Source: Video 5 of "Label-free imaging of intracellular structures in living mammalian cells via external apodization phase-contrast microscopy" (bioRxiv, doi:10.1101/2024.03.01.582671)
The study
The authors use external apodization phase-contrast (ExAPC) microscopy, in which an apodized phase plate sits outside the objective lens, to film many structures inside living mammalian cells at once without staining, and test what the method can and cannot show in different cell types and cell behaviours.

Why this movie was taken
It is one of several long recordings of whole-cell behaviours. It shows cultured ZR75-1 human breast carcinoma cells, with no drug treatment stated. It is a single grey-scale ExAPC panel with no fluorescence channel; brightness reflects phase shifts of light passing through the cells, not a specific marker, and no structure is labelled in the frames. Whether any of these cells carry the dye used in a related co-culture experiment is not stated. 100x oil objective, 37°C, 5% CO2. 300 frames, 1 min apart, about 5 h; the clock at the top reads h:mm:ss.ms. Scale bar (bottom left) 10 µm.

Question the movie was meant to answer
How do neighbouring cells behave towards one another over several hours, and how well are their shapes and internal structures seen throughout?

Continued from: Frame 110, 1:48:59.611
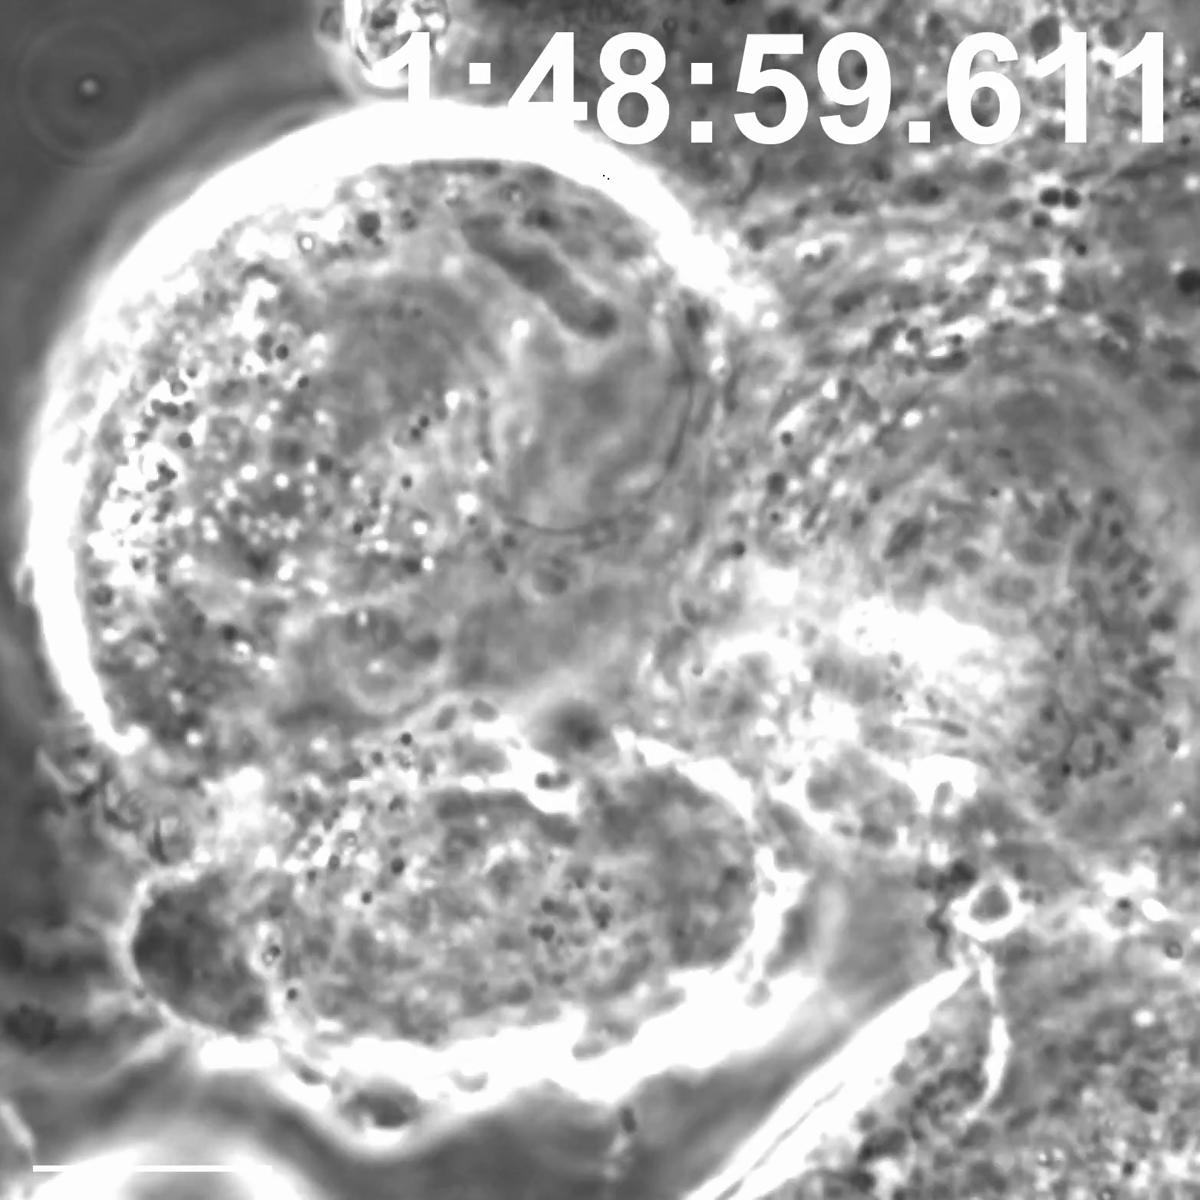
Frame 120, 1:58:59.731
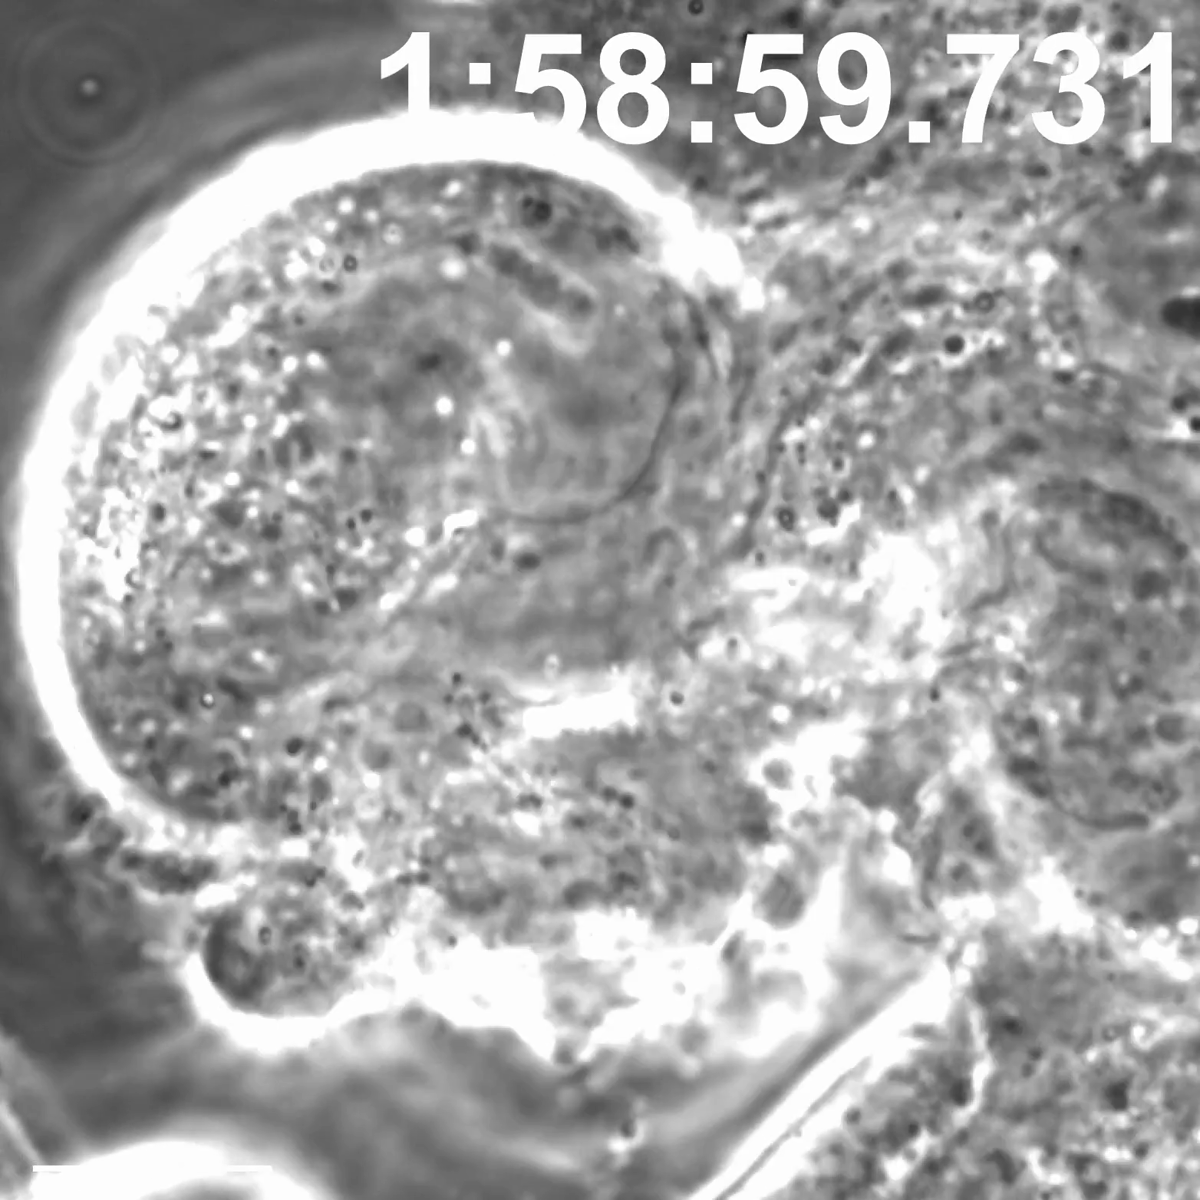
The central cell stops separating and tucks back against, and probably partly beneath, the upper cell while it keeps blebbing. Its underside retreats by roughly 4 µm, mostly after 1:52, and its granules spread up to the upper cell's lower border. By 1:56 the cleft is reduced to one short bright segment, so the detachment I described has at least partly reversed. Overlap of the two cells, rather than restored junctions, could explain this.

The long-lived bleb proves to be the central cell's own: its seam opens by 1:51, granules enter, and by 1:59 it remains a rounded, granular lobe behind a narrow neck. Cytoplasm has probably been squeezed in as the rest of the cortex contracts. At the opposite end, blebs rise at 1:52 and shrink by 1:54, and that end rounds out again by 1:56, so contractility persists.

Inside the upper cell, bright vesicles or gaps collect from about 1:53 where the nuclear fold meets the granule-rich zone. By 1:59 they form a short bright streak that continues as a faint line along that zone's lower side, perhaps the first edge of a separate compartment. The cell's steep outer edge also curves further around its lower flank, which fits continued rounding. In the large neighbour, a curved envelope with dense bodies appears, probably an intact nucleus returning to focus.

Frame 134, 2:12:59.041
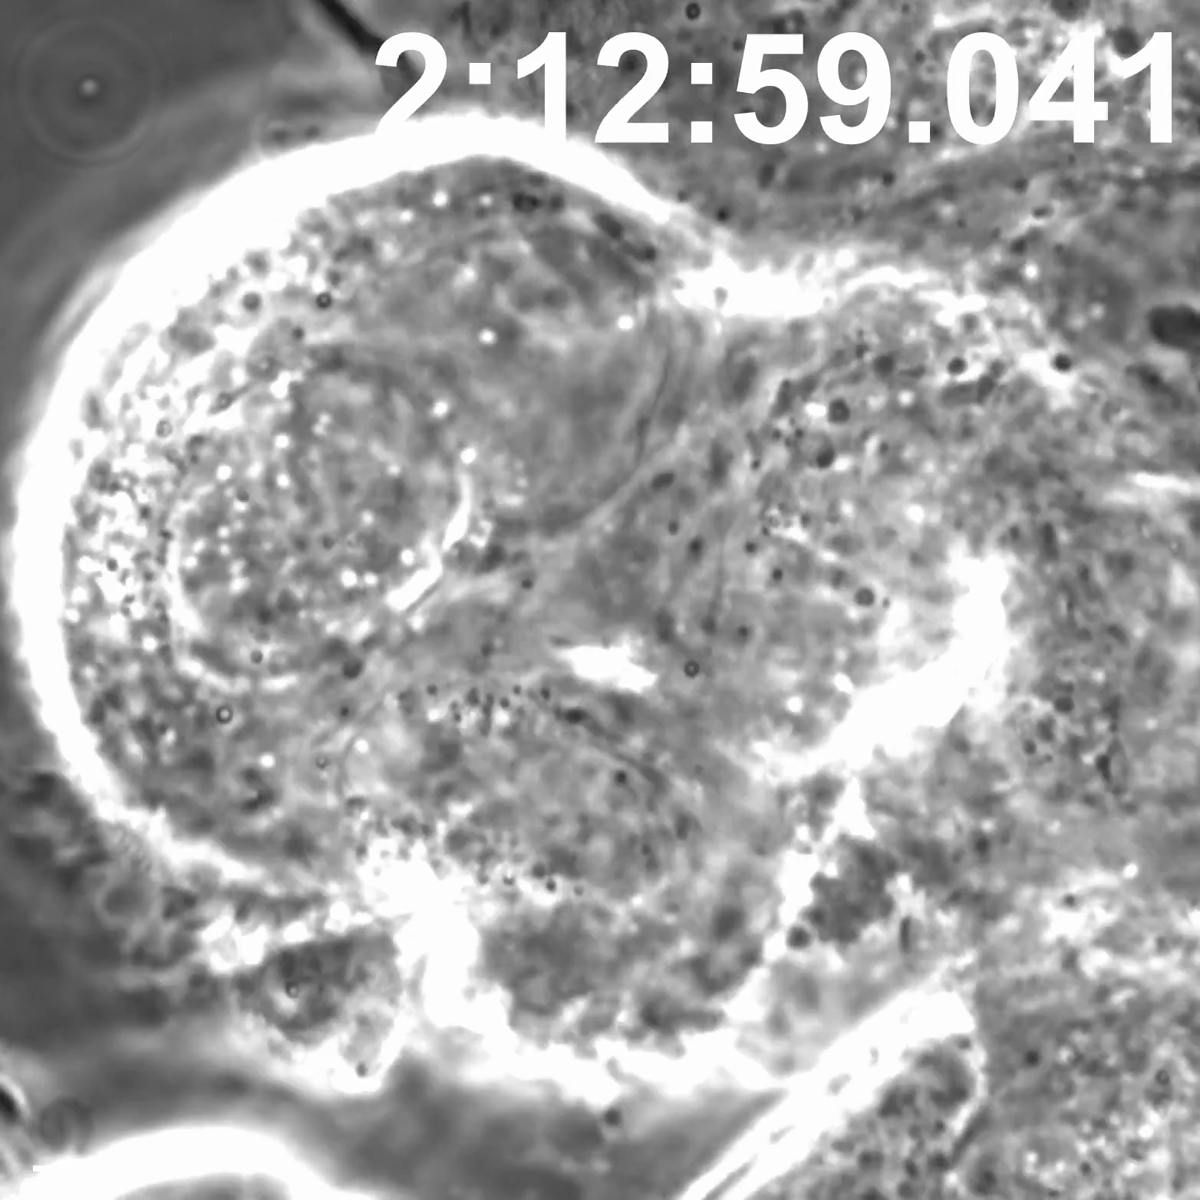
The central cell pushes back outward while still blebbing. Its underside advances by roughly 5 µm as granular cytoplasm fills the former gap, most clearly after 2:06, and small blebs come and go at its end toward the large neighbour. Its dark granules now ring a smoother oval region with curved ridges, probably its interphase nucleus, perhaps folded. The long-lived lobe becomes irregular, and the seam behind it returns, so its neck has probably constricted again.

Inside the upper cell, the granule-rich zone becomes a rounded body about 12 µm across: the bright streak beside the nucleus thickens into an arc by 2:07 and a second arc appears on the opposite lower side by 2:10. It could be an enclosed cell or an indenting lobe, but an organelle-rich zone outlined by folds or focus is equally possible; no entry was seen.

Rounding also spreads along the large neighbour. Its upper edge steepens, and by 2:11 a cleft about 10 µm long opens on its far side, probably under cortical tension. The nucleus I assigned to it lay beyond this cleft, so it may belong to another cell.

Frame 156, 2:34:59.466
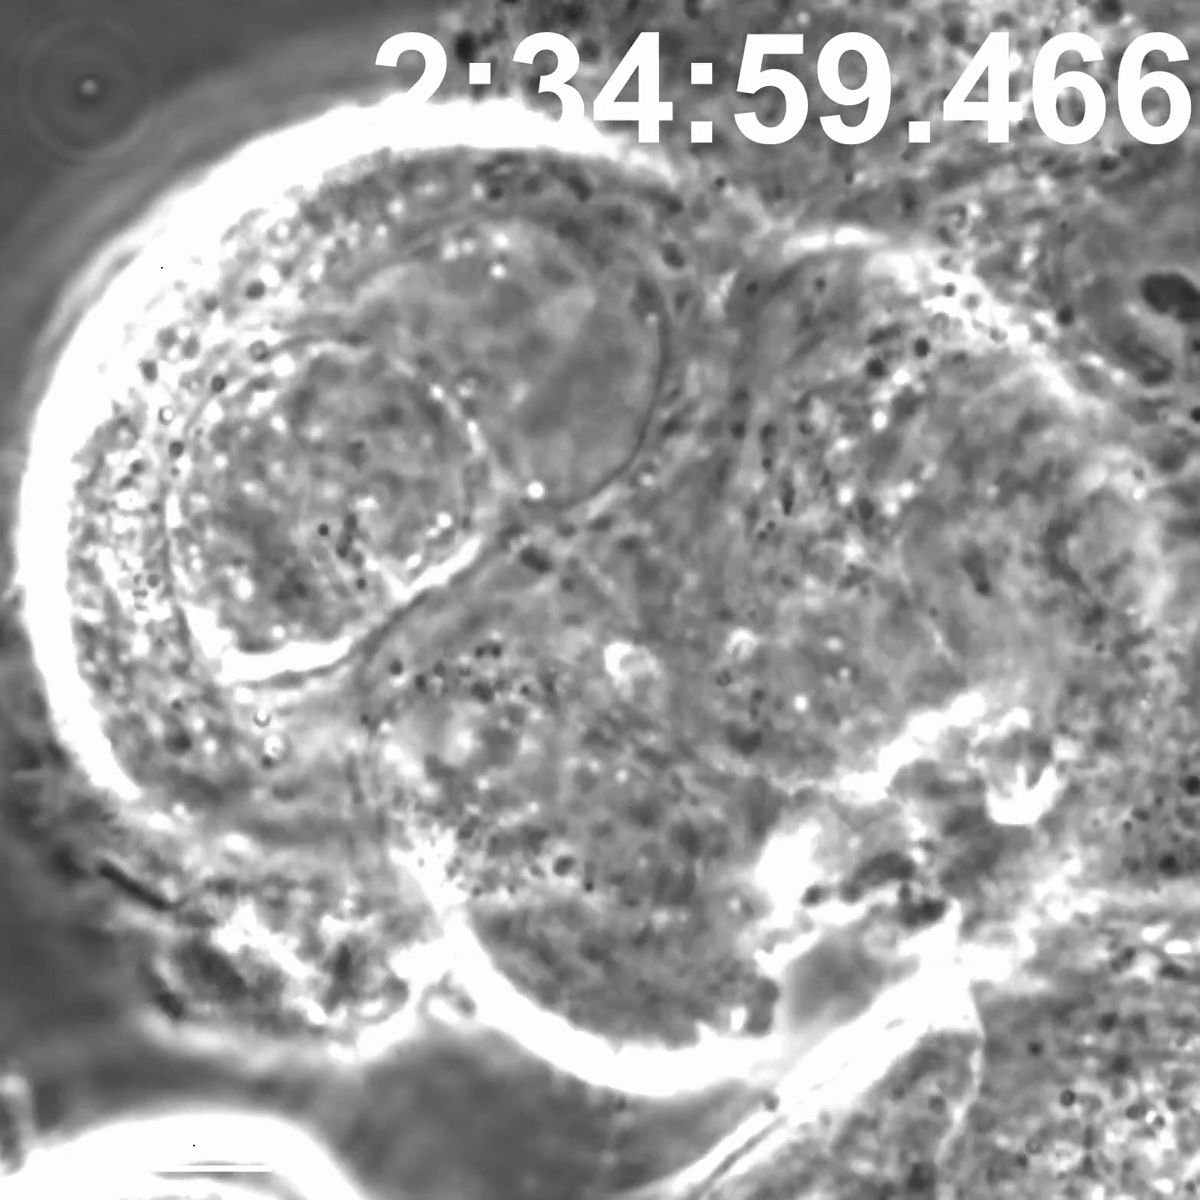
The upper cell now looks like the host in a cell-in-cell structure. The granular body inside it, still about 12 µm across, has an almost complete border by 2:20. A bright crescent thickens along its lower side by 2:28, as a fluid-filled gap between two membranes would. Beside it the upper cell's probable nucleus becomes a smooth, sharply outlined oval, flattened or indented where the body presses. This favours an enclosed cell over the organelle-rich zone or folds I left open, although the body shows no clear nucleus, no entry was seen and a deep indenting lobe remains possible. My entosis tests followed the central cell, which stays outside, so they do not rule this out.

The central cell's underside becomes a smooth convex arc as large blebs subside. Its last cleft beneath the upper cell shrinks to a small round remnant, so neighbours are again closely apposed. The large neighbour bulges outward and partly closes its far-side cleft, while small globules, probably blebs, come and go at its lower contact.

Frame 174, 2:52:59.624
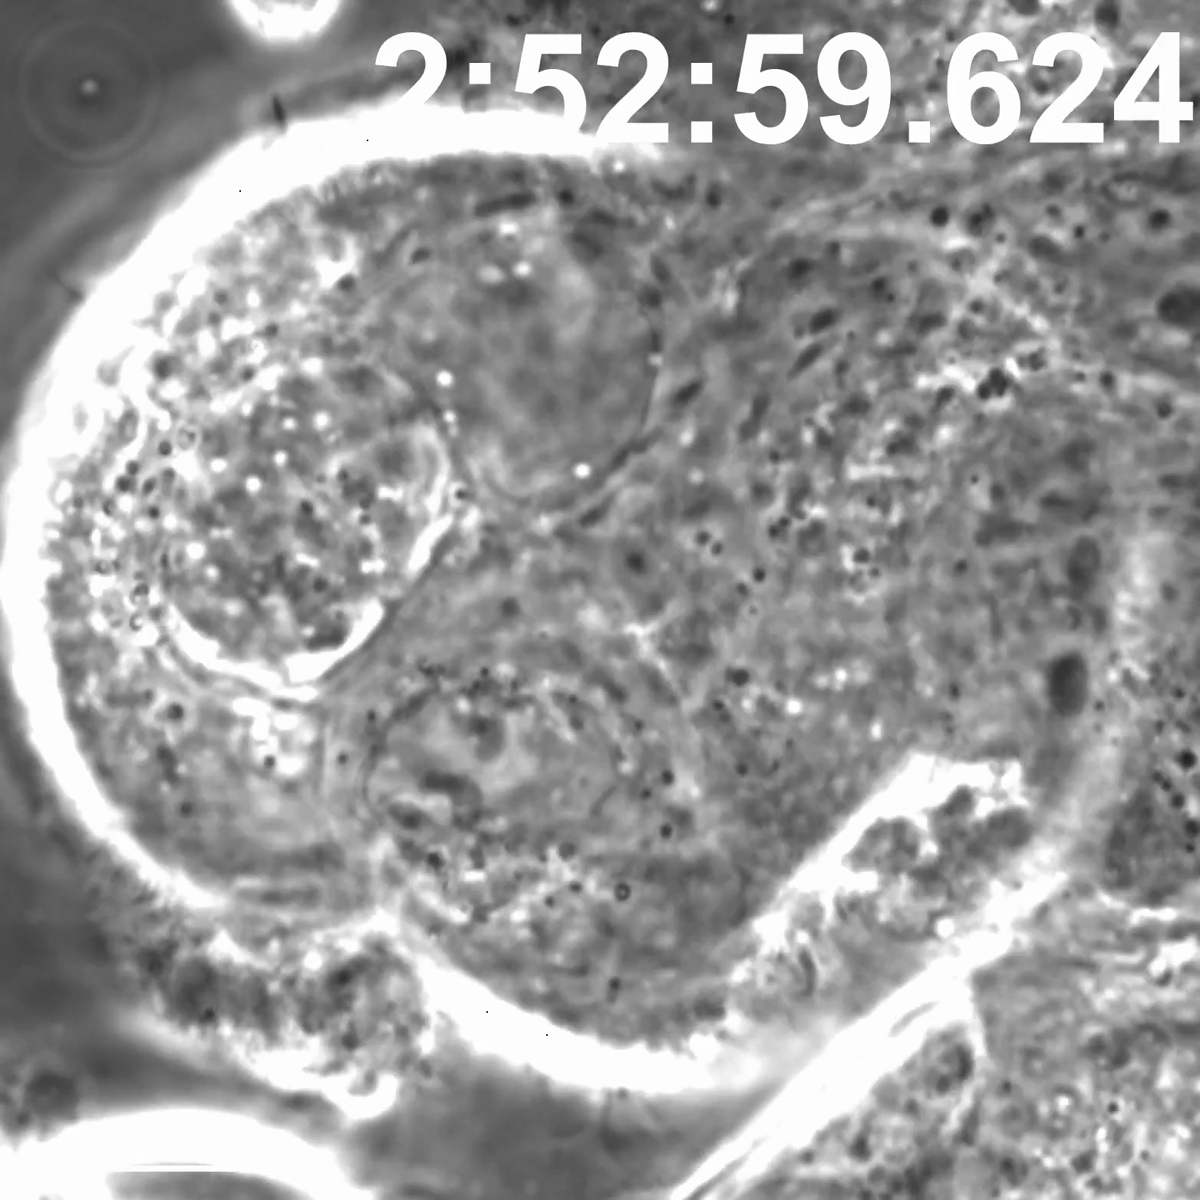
The three cells settle into a single tightly apposed cluster as large blebbing stays quiet. The last gap between the central cell and its neighbours flares irregularly at 2:38, shrinks by 2:44 and is lost by 2:47, so their membranes have probably pressed together, though restored junctions cannot be seen. The notch beneath also fills: the central cell and large neighbour now present one nearly straight, steep underside, with blebby material left outside it. Cortical tension along the cluster's free edge would produce this smoothing.

The upper cell keeps rounding, its steep edge extending about 5 µm further around its lower flank. The enclosed-looking body persists with its bright lower crescent, but its upper border blurs into surrounding granules, so complete enclosure is no better supported, and tilt or focus may explain the loss.

A rounded envelope with dense, nucleolus-like bodies becomes recognisable in the central cell from about 2:41. This favours a living interphase cell over mitosis or apoptotic extrusion. The large neighbour's far-side cleft fades at its upper end, while a broad steep margin develops lower down.

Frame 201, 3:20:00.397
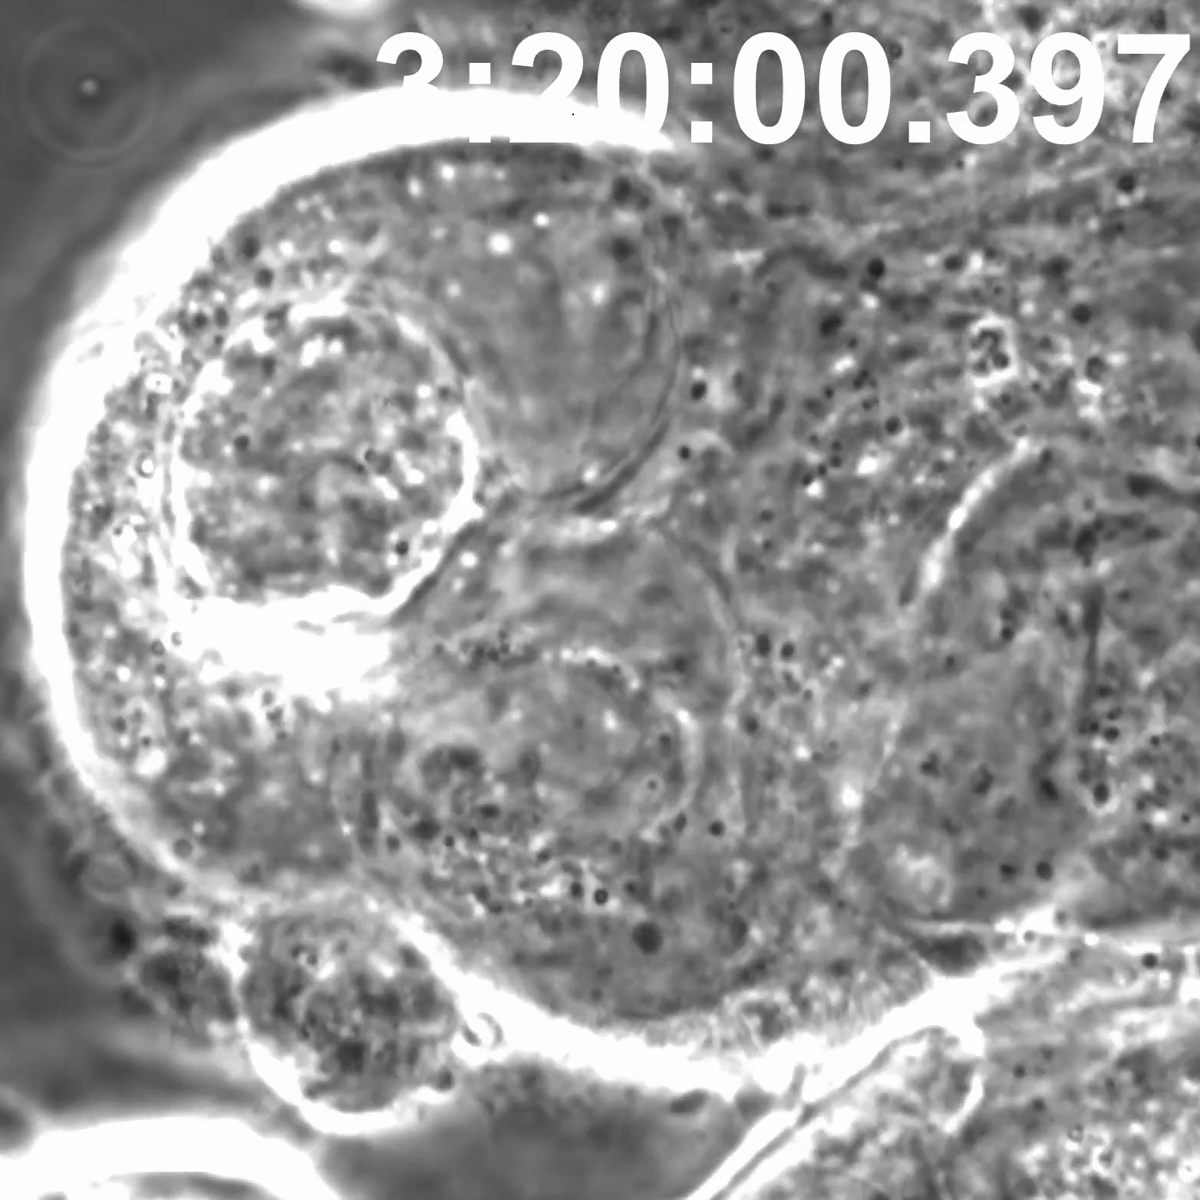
The granular body inside the upper cell now looks much more like an enclosed cell. Its upper border, blurred in the last note, returns by 3:11 and joins a nearly complete ring by 3:20, so tilt or focus probably hid it. The bright crescent beneath thickens, with pauses and a brief narrowing near 3:09, to roughly 3 to 4 µm as the body's lower side draws away from it, suggesting a fluid-filled vacuole widening between guest and host, although no entry was seen and phase halo exaggerates the gap. The body stays granular and about 12 µm across, with no evident shrinkage or breakdown that would indicate digestion.

Below, the central cell and large neighbour close the pocket of blebby material, mainly between 3:02 and 3:11, by pressing outward into one convex underside. Inside the large neighbour's territory, a curved border develops by 3:11, probably a contact with an overlapping cell, while its far-side steep margin fades. The central cell keeps an interphase-like nucleus. Outside the island, where the central cell's long-lived lobe had become irregular, the material rounds into a granular body about 9 µm wide, probably a remnant of that lobe, although overlap with debris or another cell cannot be excluded.

